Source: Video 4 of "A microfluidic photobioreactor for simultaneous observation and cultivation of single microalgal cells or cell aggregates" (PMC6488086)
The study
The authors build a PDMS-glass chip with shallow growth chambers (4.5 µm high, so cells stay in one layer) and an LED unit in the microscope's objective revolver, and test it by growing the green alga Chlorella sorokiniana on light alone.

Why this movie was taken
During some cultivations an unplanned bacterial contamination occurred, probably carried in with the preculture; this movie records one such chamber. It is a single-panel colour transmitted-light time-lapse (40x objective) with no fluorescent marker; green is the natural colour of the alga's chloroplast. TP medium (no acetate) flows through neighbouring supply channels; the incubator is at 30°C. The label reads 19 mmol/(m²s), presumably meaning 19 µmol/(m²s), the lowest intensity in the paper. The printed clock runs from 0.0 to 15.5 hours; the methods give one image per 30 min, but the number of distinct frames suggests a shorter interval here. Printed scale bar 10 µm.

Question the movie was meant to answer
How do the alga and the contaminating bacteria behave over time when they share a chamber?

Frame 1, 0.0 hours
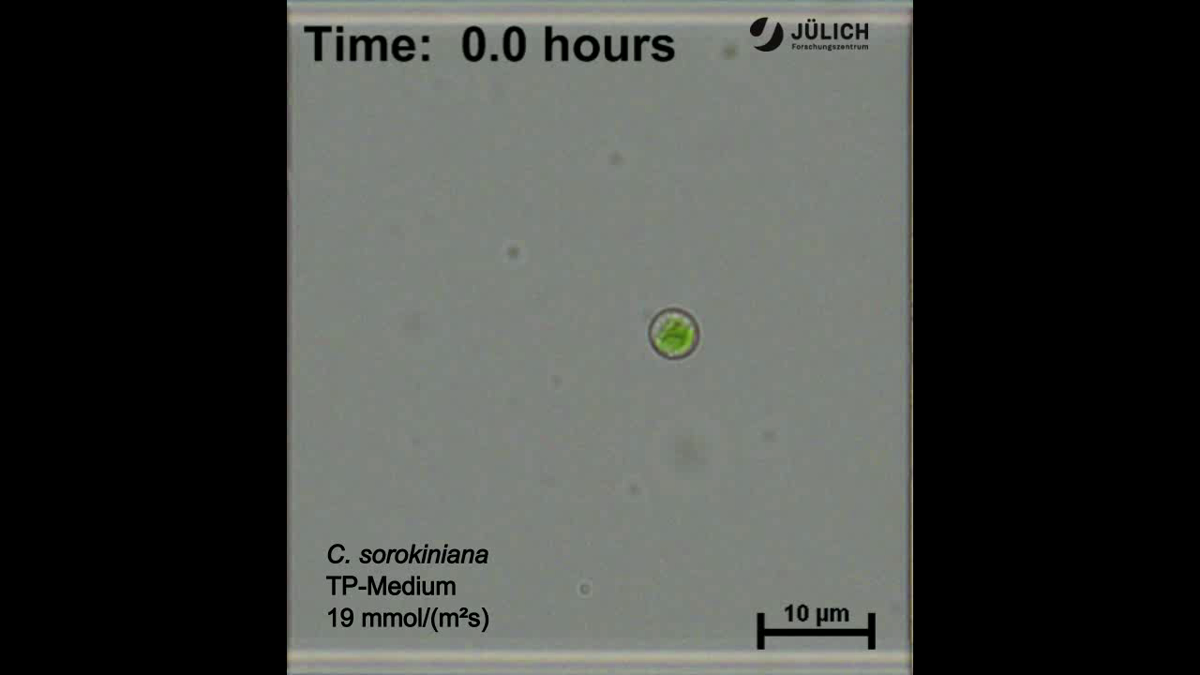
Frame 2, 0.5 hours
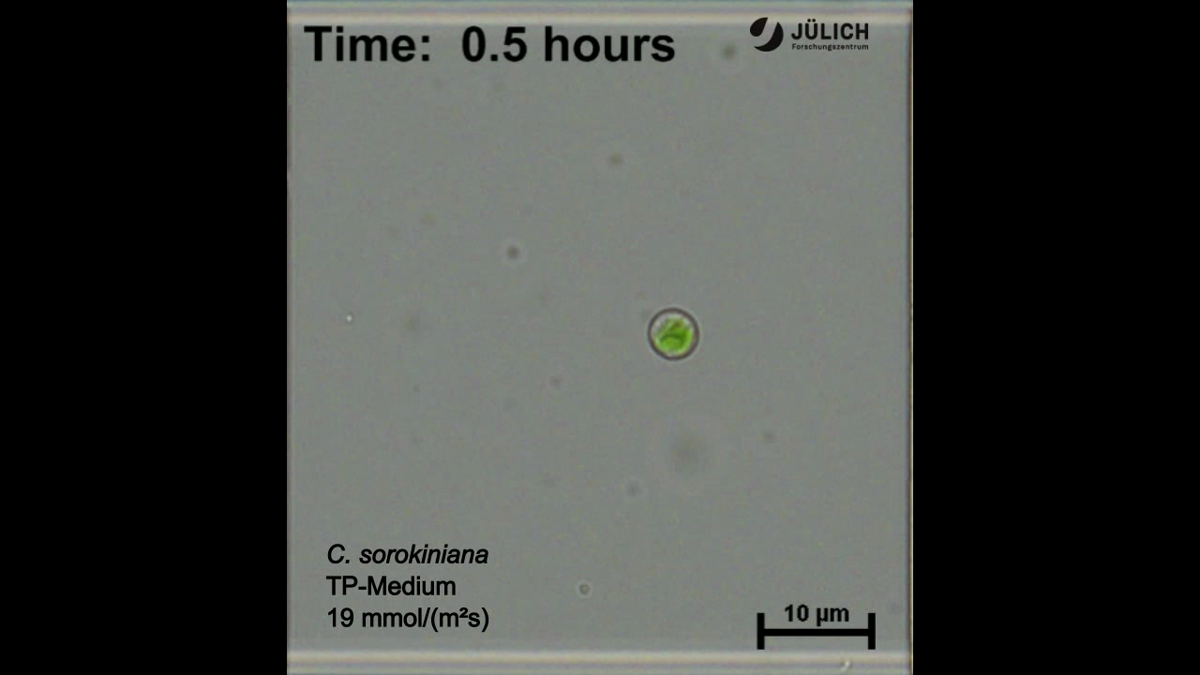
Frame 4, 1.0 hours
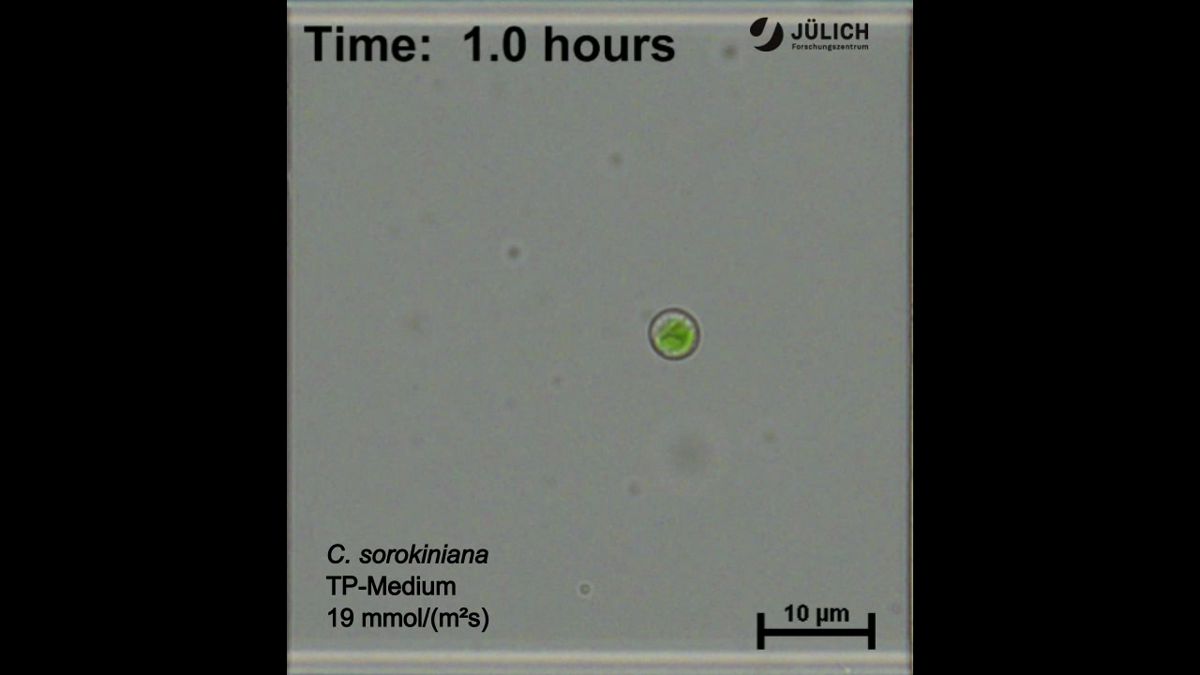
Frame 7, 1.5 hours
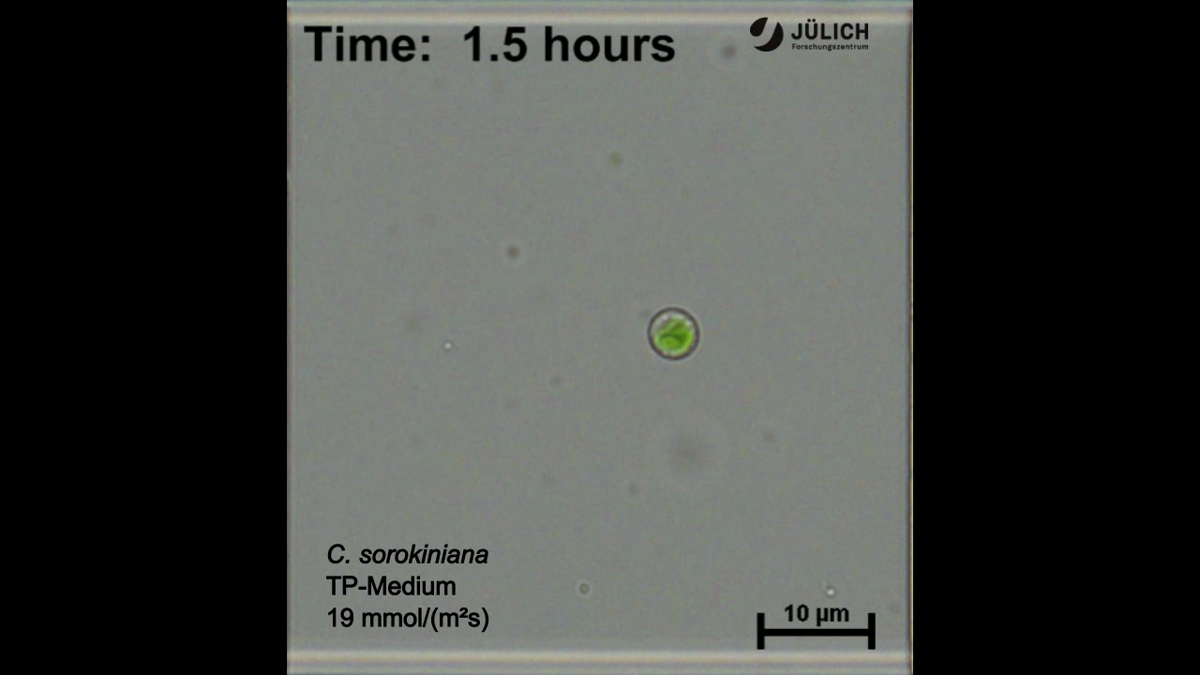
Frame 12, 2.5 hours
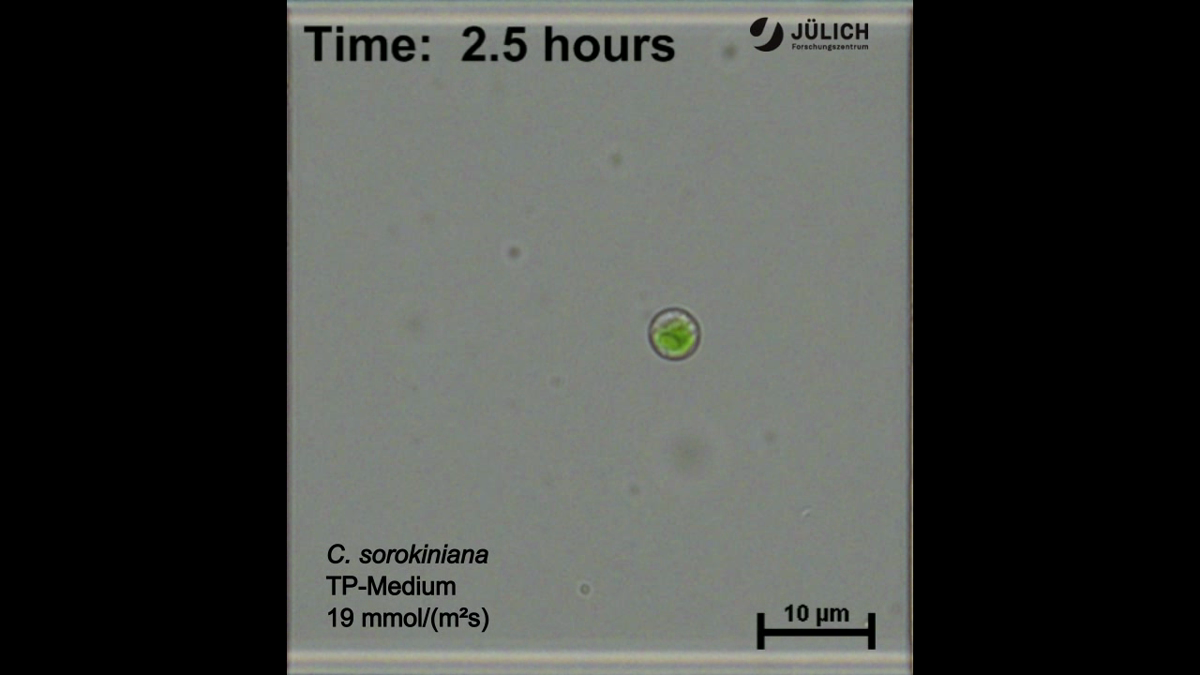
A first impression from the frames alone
The algal plastid turns in one direction throughout, and keeps turning after the wall is pinned by bacteria. Seen: the pale zone and curved cleft travel round the cell in the same sense from start to end, about 110° by the notes (about 60° before 5.5 h, about 50° in the next 10 h). The attached bacteria hold their sites, so after 5.5 h the wall does not turn in the image plane. Random rolling would be expected to reverse at times. Inference: the protoplast or plastid has a slow directional rotation inside its wall, perhaps from cytoskeletal movement or from plastid growth. The average rate falls from about 11° to 5° per hour once bacteria are present. That could mean early whole-cell rolling was stopped by adhering bacteria, or that rotation slowed with growth. The notes measured the turn but did not discuss its constant sense or its slowing.

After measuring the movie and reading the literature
Alga's contents can turn inside a still wall
In one Chlorella cell whose wall is marked by attached bacteria that stay put, the green contents turn about 50 degrees as one block over ten hours; two clean-chamber cells also turn for hours, in opposite directions, while most of their neighbours do not visibly turn.

Chlorella has no flagella and a stiff wall, so its plastid might be expected to sit still. In this movie it does not. One limit comes first: with no focus stack, wall stain or inhibitor, the cause cannot be tested here.

The 80 frames hold 32 distinct images, half an hour apart. Plastid, pyrenoid-like body and pale zone go round clockwise together. In polar coordinates the interior turned 57-61° in the first 5.5 h and 52° in the next 10 h. All 14 sampled 2.5 h intervals are positive. The attached bacteria mark the wall: from 6.5 h their pattern shifted less than 1° in total. Each layer from 0.3 to 0.85 of the radius turned 52-62°, while just outside the wall the shift was zero. The contents turn inside a still wall, at least after bacteria arrive, in 1 of 1 wall-marked cells. Earlier, no trustworthy wall mark exists.

The reader's slowing is only partly right. The turn almost stops at 8-10.5 h and resumes at about 7.5° per hour while more bacteria attach, so braking by bacteria is unlikely.

In other movies, with no visible bacteria, the result is mixed. At 110 µmol light the mother cell carries its pyrenoid clockwise through about a full turn. One of her eight daughters turns its interior counterclockwise by about 450° while its outline and neighbour contacts shift about 1°. Of the other seven, four keep the pyrenoid in place and three cannot be scored. The high-light founder drifts counterclockwise with poor matches; the low-light founder makes one circuit and then has no net turn for about 15 h. Clear sustained turning thus appears in 3 of 12 cells, with either sense. Opposite turns and still neighbours in one chamber argue against flow or the revolver as the driver.

The best reading is slow turning of the interior within its wall in some growing cells. Seen: the slip against marked wall or fixed outline. Untested: motor, 3D path, and whether the membrane slips or the plastid moves in the cytoplasm. Reshaping or tilt may contribute in S4, but cannot give more than a full turn in the daughter.

The paper never mentions it. Figure 4D shows five images of this cell in which the turn is visible; the text concerns the presumed parasite. The nearest opened papers describe constant-direction streaming in green Paramecium and rotating protoplasts in colonial embryos. I found no report in Chlorella, but ten searches of open titles and abstracts cannot exclude older descriptions, so I score novelty modestly.

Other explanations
1) Whole cell rolls or spins: excluded in the image plane for S4 after 6 h (about 3%); open (about 40%) for S4 before 5.5 h and for S1 and the S2 mother. The S4 ring is about 4.1-4.6 µm beside a 4.5 µm chamber height, so roof and floor may hold it. 2) Plastid growth or reshaping that mimics turning: about 15% for S4; for: the cleft and pale zone change shape; against: equal angles at all radii, r=0.94 derotated; cannot explain more than a full turn in the S2 daughter. 3) Out-of-plane tilt only: about 7%; against: in-plane turn of the whole pattern; some early tilt is possible (luminance match 0.74; the 0.60R ring disagrees). 4) Bacteria held by the glass while the cell spins: about 5%; they stand radially on the rim and follow it as it grows. 5) Bacteria drive or brake it: about 5%; turning precedes attachment, occurs in a clean chamber, and resumes as more bacteria attach. 6) Flow or revolver motion: about 5%; mother and daughter in one chamber turn oppositely, and neighbours stay still.

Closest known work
Nearest opened: PMC2131778, constant-direction, microtubule-based streaming in green Paramecium; same: persistent one-way rotation of cell contents; differs: ciliate host streaming that carries its algae, not an alga turning inside its own wall. PMC6560780 (opened): Astrephomene daughter protoplasts rotate outward during embryo cleavage; differs: brief, developmental, multicellular. PMC4913114 (opened): Vampirovibrio attachment and a clear zone on Chlorella; no rotation passage. PMC8232753, PMC5289587, PMC9448001 (opened): algal division papers; no matching rotation passage. PMC5103382, PMC3859500: abstracts only. From memory, untested: one-off protoplast turn before cleavage in Chlamydomonas and some chlorococcaleans; cytoplasmic rotation in Characeae. Left as new: hours-long turning of the interior against a marked, still wall in Chlorella (1 cell), with opposite senses in two clean-chamber cells.

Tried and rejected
Artefacts: frame repeats (collapsed to 32 images), drift (about 1 px), correlation error (rotation control within about 1.5°). A dark mark outside the S4 rim near 215° is fixed from 0 h, but may be a chamber smudge, so it was not used to prove a still wall early. A universal clockwise sense was rejected: S3 nets -183° (poor matches, 0.47-0.88, path 481°) and the S2 daughter is counterclockwise. A general property of all cells was rejected: 7 of 8 S2 daughters show no clear turn. S1 automatic total (net 279°, path 1227°, 31 positive and 23 negative steps) is unreliable; by eye one clockwise circuit around f38-f52, then no net turn in frames 54-131. S3 daughters too textured to score. Steady slowing by bacteria rejected because the rate recovers after 10.5 h.

